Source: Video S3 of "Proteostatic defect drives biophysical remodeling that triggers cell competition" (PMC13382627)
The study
The authors use MDCK (canine kidney epithelial) cells carrying a tetracycline-inducible shRNA against the ribosomal protein Rpl24. They mix them with normal MDCK cells and ask how the two populations fare in a shared confluent layer.

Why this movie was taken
It is the no-tetracycline condition, so Rpl24 knockdown is not induced. Normal MDCK cells and MDCK-pTR Rpl24-shRNA1 cells were plated at 10:1 on collagen, and filming began about 24 h later. Single panel: Rpl24-shRNA1 cells are GFP-positive (green); normal cells are unlabelled and seen only in the grey transmitted-light image. SYTOX Orange in the medium enters cells with damaged membranes and binds DNA, marking dead cells; its display colour is not stated, but is probably orange. Confocal time-lapse, one image every 30 min for 24 h; the printed clock runs from 0 to 1440 min. Scale bar 10 µm.

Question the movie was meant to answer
Without induced knockdown, what happens over 24 h to the green cells and their unlabelled neighbours, and does either population take up SYTOX or leave the layer?

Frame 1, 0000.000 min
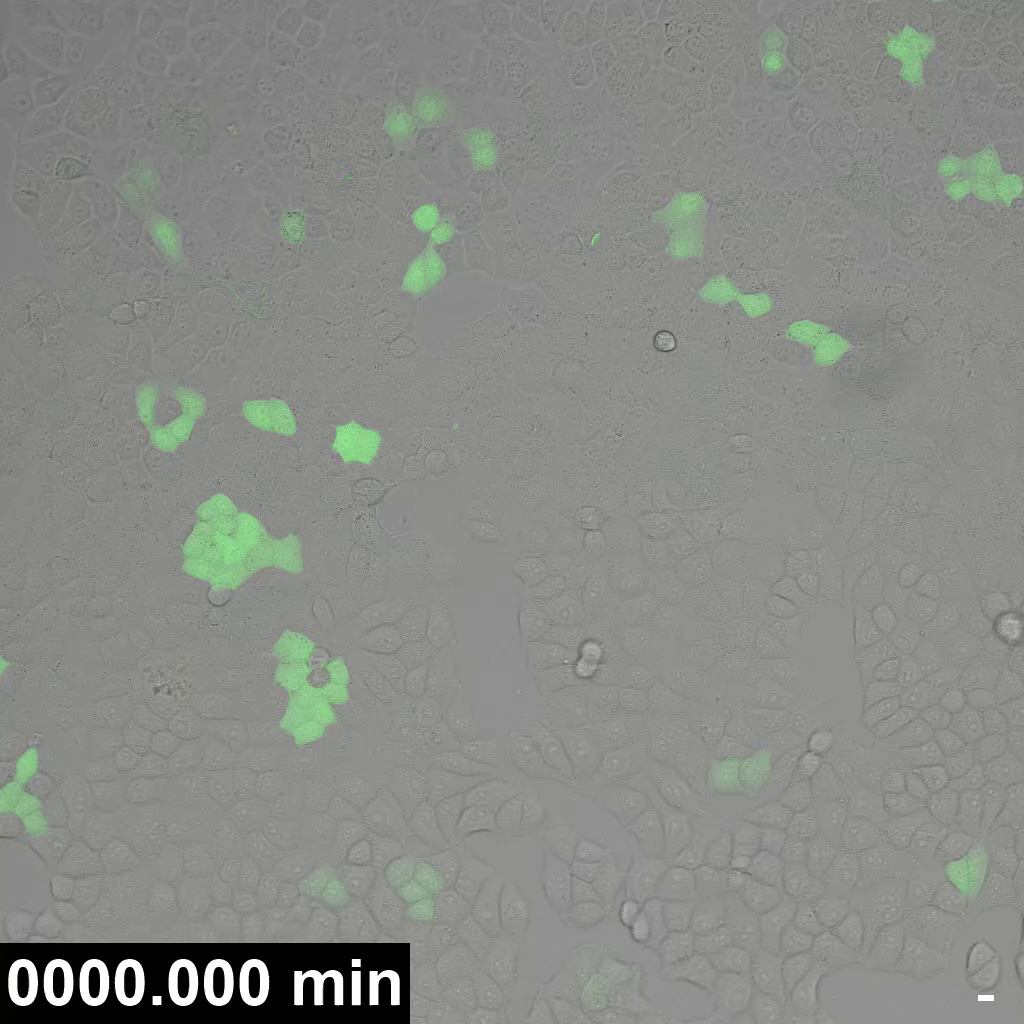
MDCK cells form a kidney-type epithelium: E-cadherin junctions and actomyosin tension join them into a sheet, which normally balances division against loss by extruding surplus or dying cells. Here GFP-positive cells carrying an inducible shRNA share that sheet with about ten times as many normal cells. Rpl24 is a protein of the large ribosomal subunit. Its knockdown would be expected to slow protein synthesis (in mouse tumour cells, reduced Rpl24 does this without changing ribosomal subunit abundance [PMC8668188]) and could make a cell a "loser" beside fitter neighbours. Without tetracycline the shRNA should stay off, so this movie tests whether GFP, the silent construct or mixing alone harms the cells. That control matters because a few MDCK sub-clones die when mixed with their parental cells even without any knockdown [PMC4511643].

At the start the GFP-positive cells look well integrated. They lie flat and angular, singly, in pairs or in small patches that are probably clones grown since plating, and some patches partly encircle unlabelled cells without obvious gaps between them. Their GFP levels vary, through expression or focal height. The sheet is not yet closed: cell-free gaps remain, mostly among unlabelled cells, leaving room to spread and divide. A few unlabelled cells are rounded, some in pairs, which suggests mitosis, though one image cannot exclude detachment. Neither population shows clear SYTOX-positive nuclei, so membrane rupture is rare at this point.

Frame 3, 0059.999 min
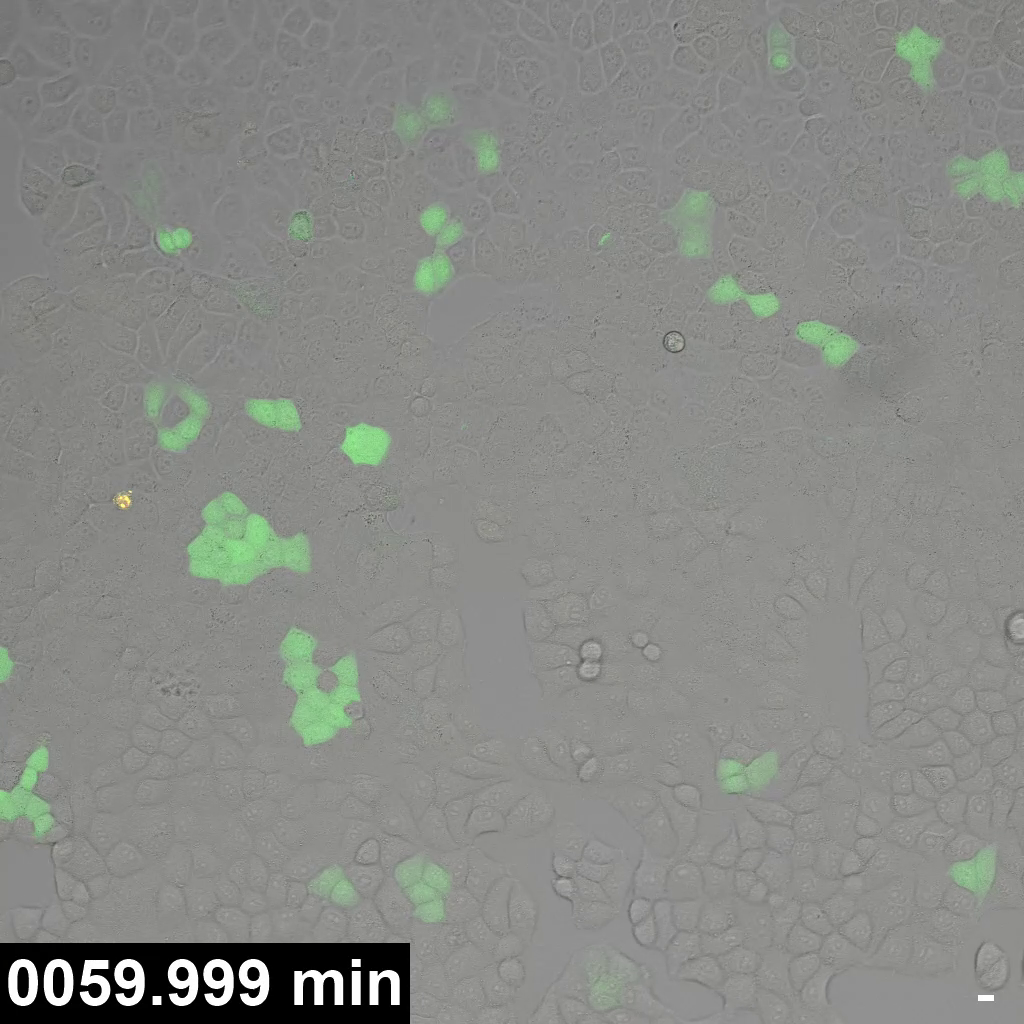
Several GFP-positive cells are dividing, so the uninduced shRNA line is cycling inside the mixed sheet. The clearest example is one cell of a pair in the lower part of the sheet: it is rounded and brighter at 30 min, then split into two compact halves by 60 min. Mitotic cells round up by stiffening their cortex and loosening substrate adhesion; the brightening probably reflects the same GFP in a thicker cell. A second, elongated cell has become two touching round daughters, and a few other patches show probable new divisions. Among normal cells, rounded pairs appear and others flatten, supporting the earlier mitosis reading. One solitary round cell, however, stays unchanged and SYTOX-negative, so it may be detached but intact.

The first clear SYTOX signal appears on top of unlabelled cells. It is a round, clumped body about 8 µm across, smaller than its neighbours, and looks like condensed or fragmented DNA. The cells at that spot were flat and intact at 30 min and none is missing at 60 min, so the body was probably shed by a cell that died elsewhere and has settled here. No GFP-positive cell has visibly taken up SYTOX.

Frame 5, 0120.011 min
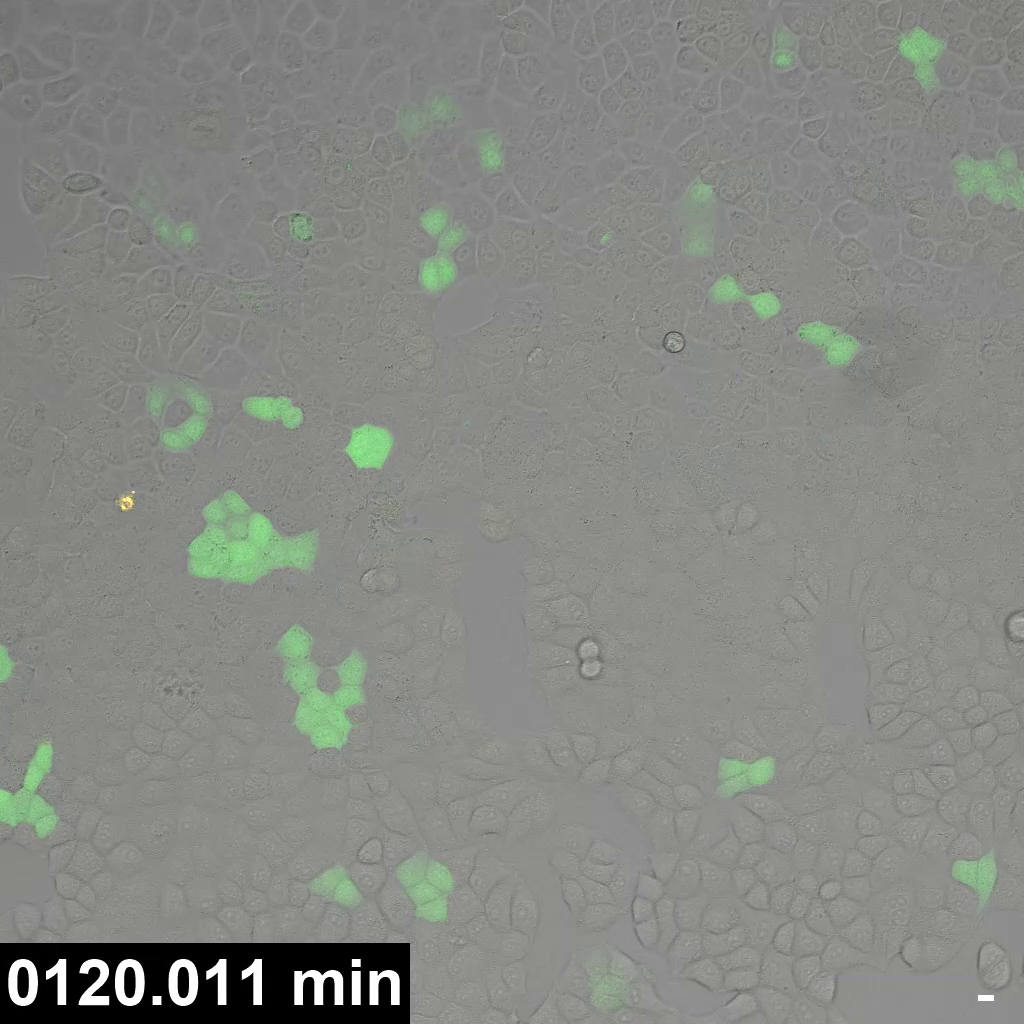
The sheet is still growing and closing its gaps, and the uninduced GFP-positive cells are taking part. The close-set GFP-positive daughters seen at 60 min have moved apart, flattened and dimmed by 90 min. This fits daughters re-spreading after division and supports cell thickness, rather than expression, as the cause of the earlier brightening. By 120 min one end of a formerly smooth GFP-positive pair has rounded up, and in the lower pair the undivided cell has become rounder and brighter beside its neighbour's new daughters. Both are probably entering or finishing division.

Normal cells are cycling too: one rounded pair has merged back into the layer, and new pairs have appeared. The central gaps have narrowed modestly, probably through spreading and crowding by new cells. One bright-edged unlabelled pair has now stayed round for two hours, since the start, longer than daughters usually take to flatten, so it may be poorly attached.

No new SYTOX-positive cell appears in either population. The existing signal shifts only as far as its neighbours, so it is probably stuck to the sheet rather than drifting freely.

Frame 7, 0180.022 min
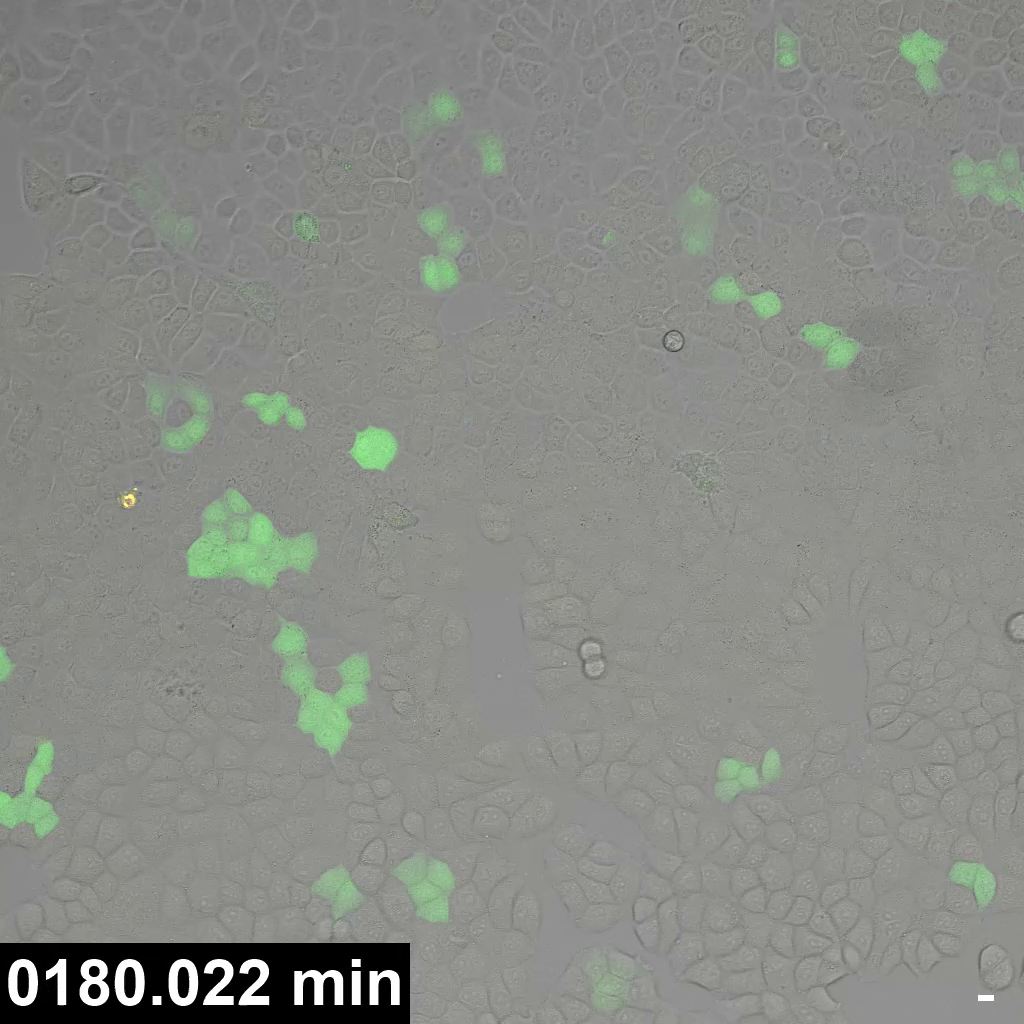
The uninduced GFP-positive cells keep dividing within the sheet. The pair that had a rounded end at 120 min is now a chain of three or four lobes. In the lower pair, the cell still undivided at 60 min has now split as well, leaving a compact cell and a partly separated oval one by 150 min, so two cells have become four in about two and a half hours. Normal cells cycle alongside them: two rounded pairs have flattened into the layer, and a cell beside the V-shaped GFP patch is round at 150 min and apparently two by 180 min.

The gaps narrow further, probably as new cells and spreading edges fill them. The V-shaped patch draws out pointed ends, suggesting active crawling or tension from neighbours.

One isolated GFP-positive cell is coarsely granular but keeps its size and GFP level, so granularity alone does not yet mean it is failing. A granular patch has also appeared among the normal cells, either a deteriorating cell or settled debris. Neither shows SYTOX. The single SYTOX body remains alone, and the bright-edged round pair is still round after three hours, strengthening the case for poor attachment.

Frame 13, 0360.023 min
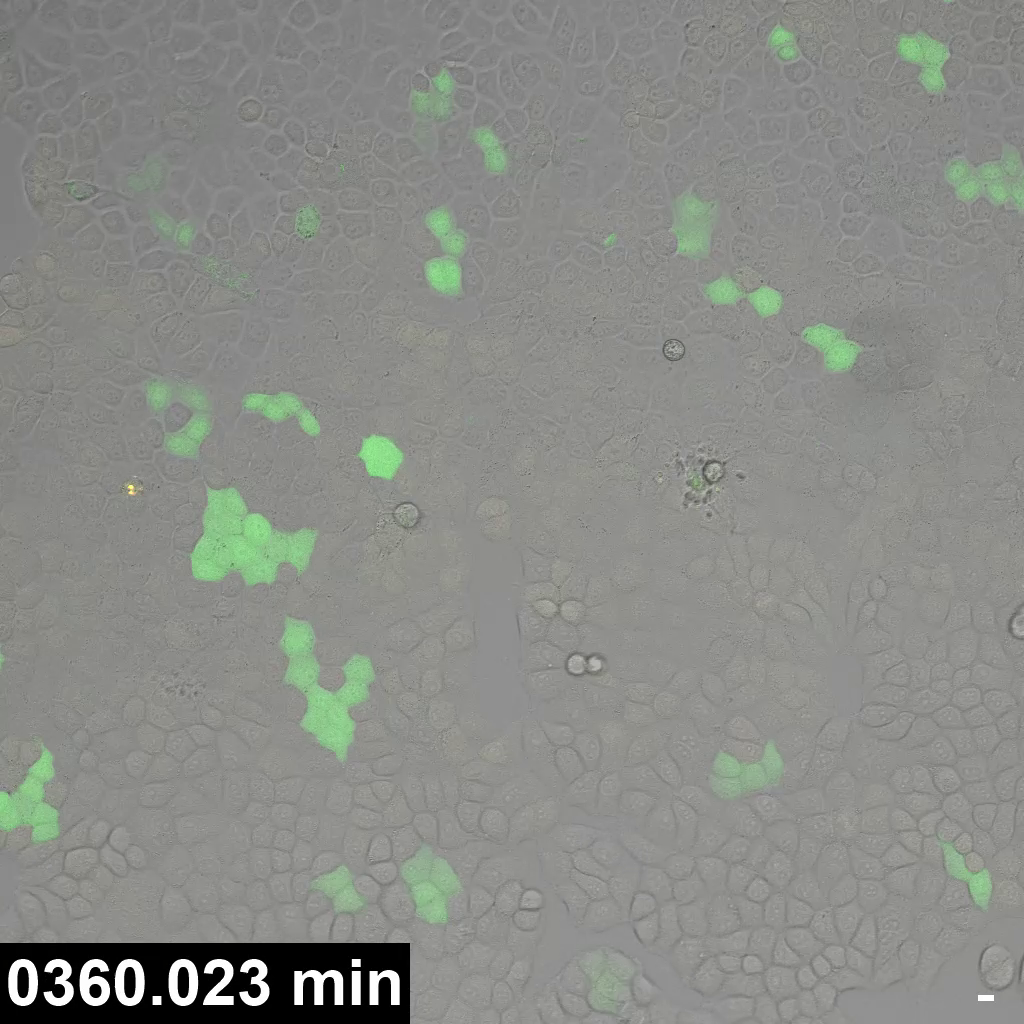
Most uninduced GFP-positive cells remain viable and integrated, while a few isolated granular cells deteriorate. The four compact daughters in the lower part of the sheet flatten and dim, as expected from re-spreading after division. Two cells of another clone stay joined only by the narrow contact they have had since the start, so that shape is stable. In the upper sheet one GFP-positive cell splits at about 210 min and a neighbour at about 270 min, a further pair of divisions. Normal cells add rounded pairs, and the central gap loses about a third of its area.

The granular patch noted at 180 min proves to be a dying cell. It breaks into bleb-like fragments from 210 min and later bears a round refractile body, a sequence resembling apoptosis. Its faint green granules appeared only as it contracted and stay dimmer than most GFP-positive clones, so it was probably a normal cell with autofluorescent granules, though a very dim GFP cell is not excluded. A second granular cell rounds up beside the lone bright GFP-positive cell. Neither takes up SYTOX, so their membranes may still exclude the dye. The persistent round pair swivels in place, supporting weak attachment.

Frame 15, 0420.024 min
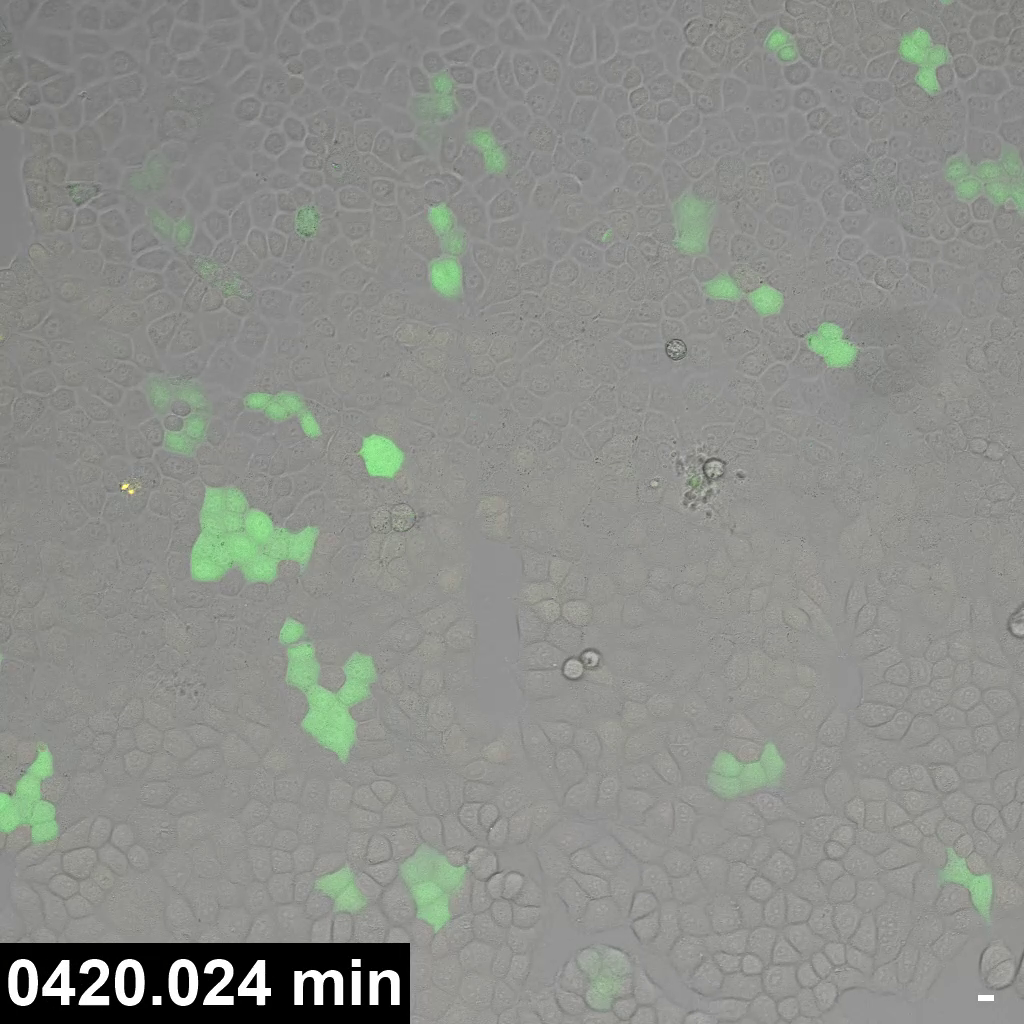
Both populations keep dividing where they touch, so contact with uninduced Rpl24-shRNA1 cells is not obviously blocking normal cells, or the reverse. The best example is the unlabelled cell almost enclosed by the ring-like GFP patch, which already meets a normal neighbour on one side: still single at 390 min, it is replaced by two compact, touching cells at 420 min, as expected from division. Beside a lower GFP patch, a normal cell rounded at 390 min likewise gives way to a pair. Among GFP-positive cells, one of the bright pair on the far side of the sheet splits at 390 min. The V-shaped patch's end cell contracts and its neck narrows, consistent with changing tension or migration. A small gap bordered by another GFP clone seals over, so both populations now line a closed junction there.

Beside the lone bright GFP-positive cell, the rounded granular cell has a granular neighbour that was already present as a flat cell and now rounds up against it. Two ailing cells, rather than two daughters, is therefore the likelier reading. The fragmented cell remains SYTOX-negative, and no new SYTOX-positive cell appears in either population.

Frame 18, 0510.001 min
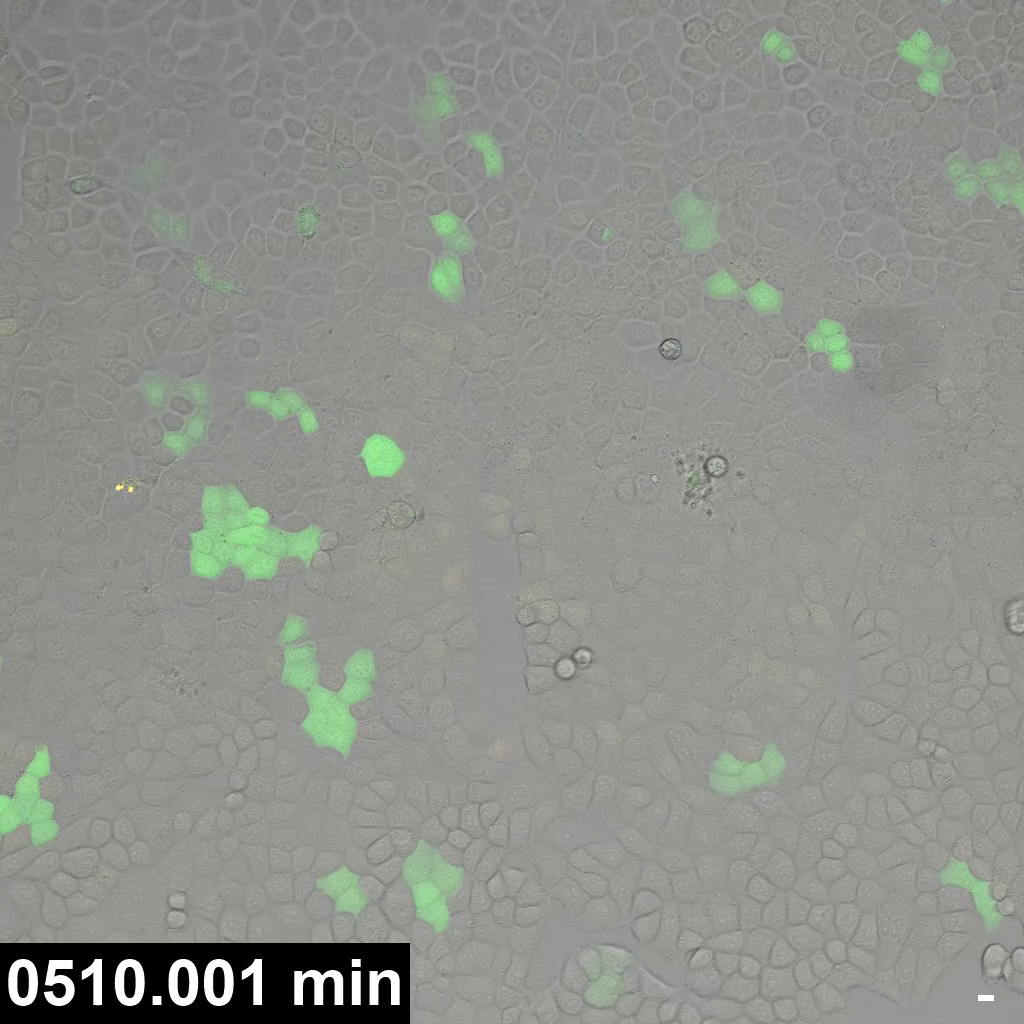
Uninduced GFP-positive cells are still completing divisions inside their own clones, even in the largest patch, so crowding among themselves has not stopped them cycling. The rounded, bright cell in that patch remains compact until 480 min, and by 510 min a small round cell and an elongated one lie in its place, probably new daughters. In the bright pair at the dark smudge, the second cell follows its partner: it splits by 450 min, with one round cell at the end, and four separate cells are clear by 480 min. Both members of that pair have therefore divided within about an hour of each other.

Normal cells keep pace: new round pairs appear beside the large patch and elsewhere. The two cells in the GFP ring persist and lose their bright edges, supporting division followed by re-spreading. The central gap barely changes.

Near the lone bright GFP-positive cell, one of the two granular cells fades while its neighbour stays round and intact. The SYTOX-positive material separates into smaller pieces, consistent with fragmenting DNA-containing debris. No new SYTOX-positive cell appears, and the blebbed remnant still excludes the dye.

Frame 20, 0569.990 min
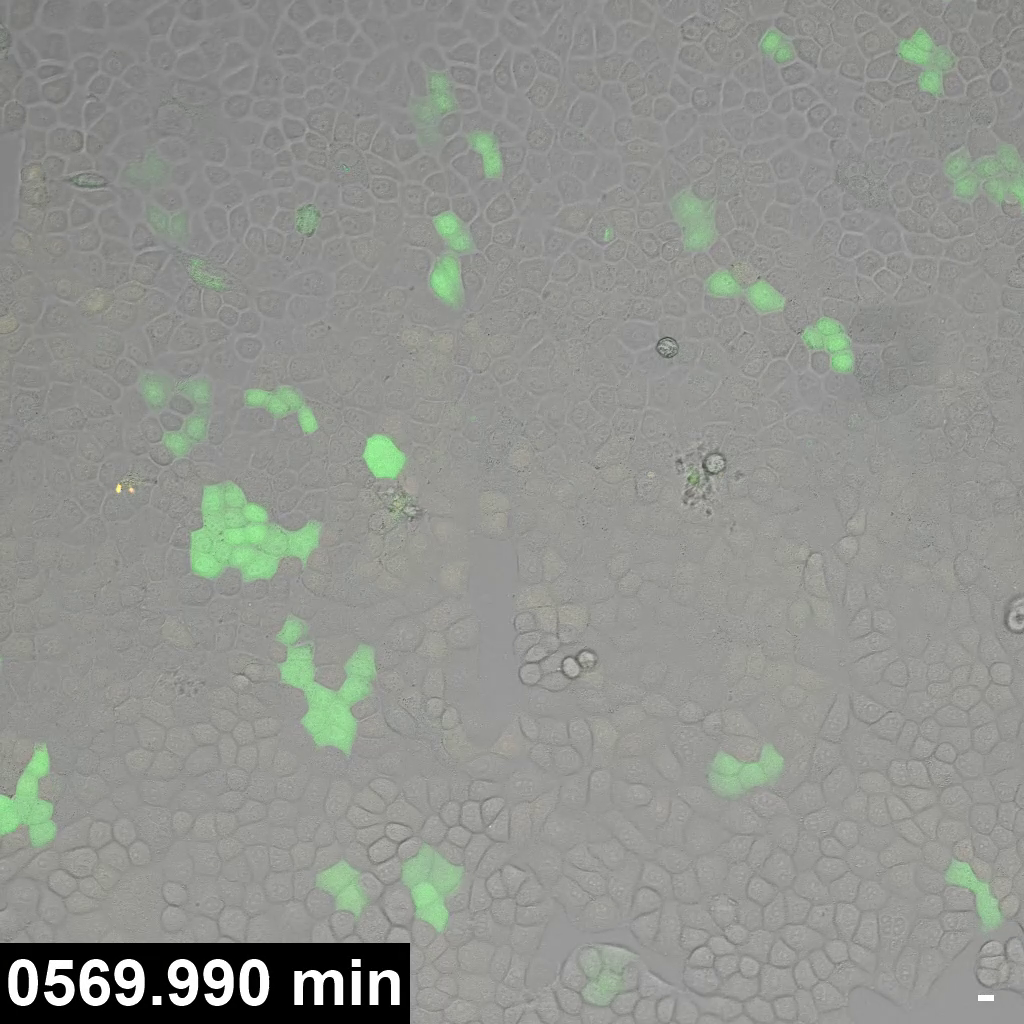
The rounded granular cell beside the lone bright GFP-positive cell now breaks down. It is still round at 510 min, but by 540 min it has collapsed into irregular fragments, which persist at 570 min. This abrupt change fits apoptotic fragmentation. The remains contain faint green specks, like the earlier blebbed remnant. Before it collapsed this cell was far dimmer than any GFP-positive clone, so it was probably a normal cell with autofluorescent granules. No SYTOX signal appears there, and its bright neighbour stays flat and intact, so the loss is local.

The rest of the sheet keeps proliferating. In the largest GFP patch, the elongated cell next to the small round one gives way to two compact lobes, probably another division. The normal pair at that patch's tip flattens into the layer, as daughters do. Another normal cell rounds up at the gap edge, beside the persistent round pair, perhaps entering mitosis. The old SYTOX-positive fragments remain the only ones, and the gap hardly changes.

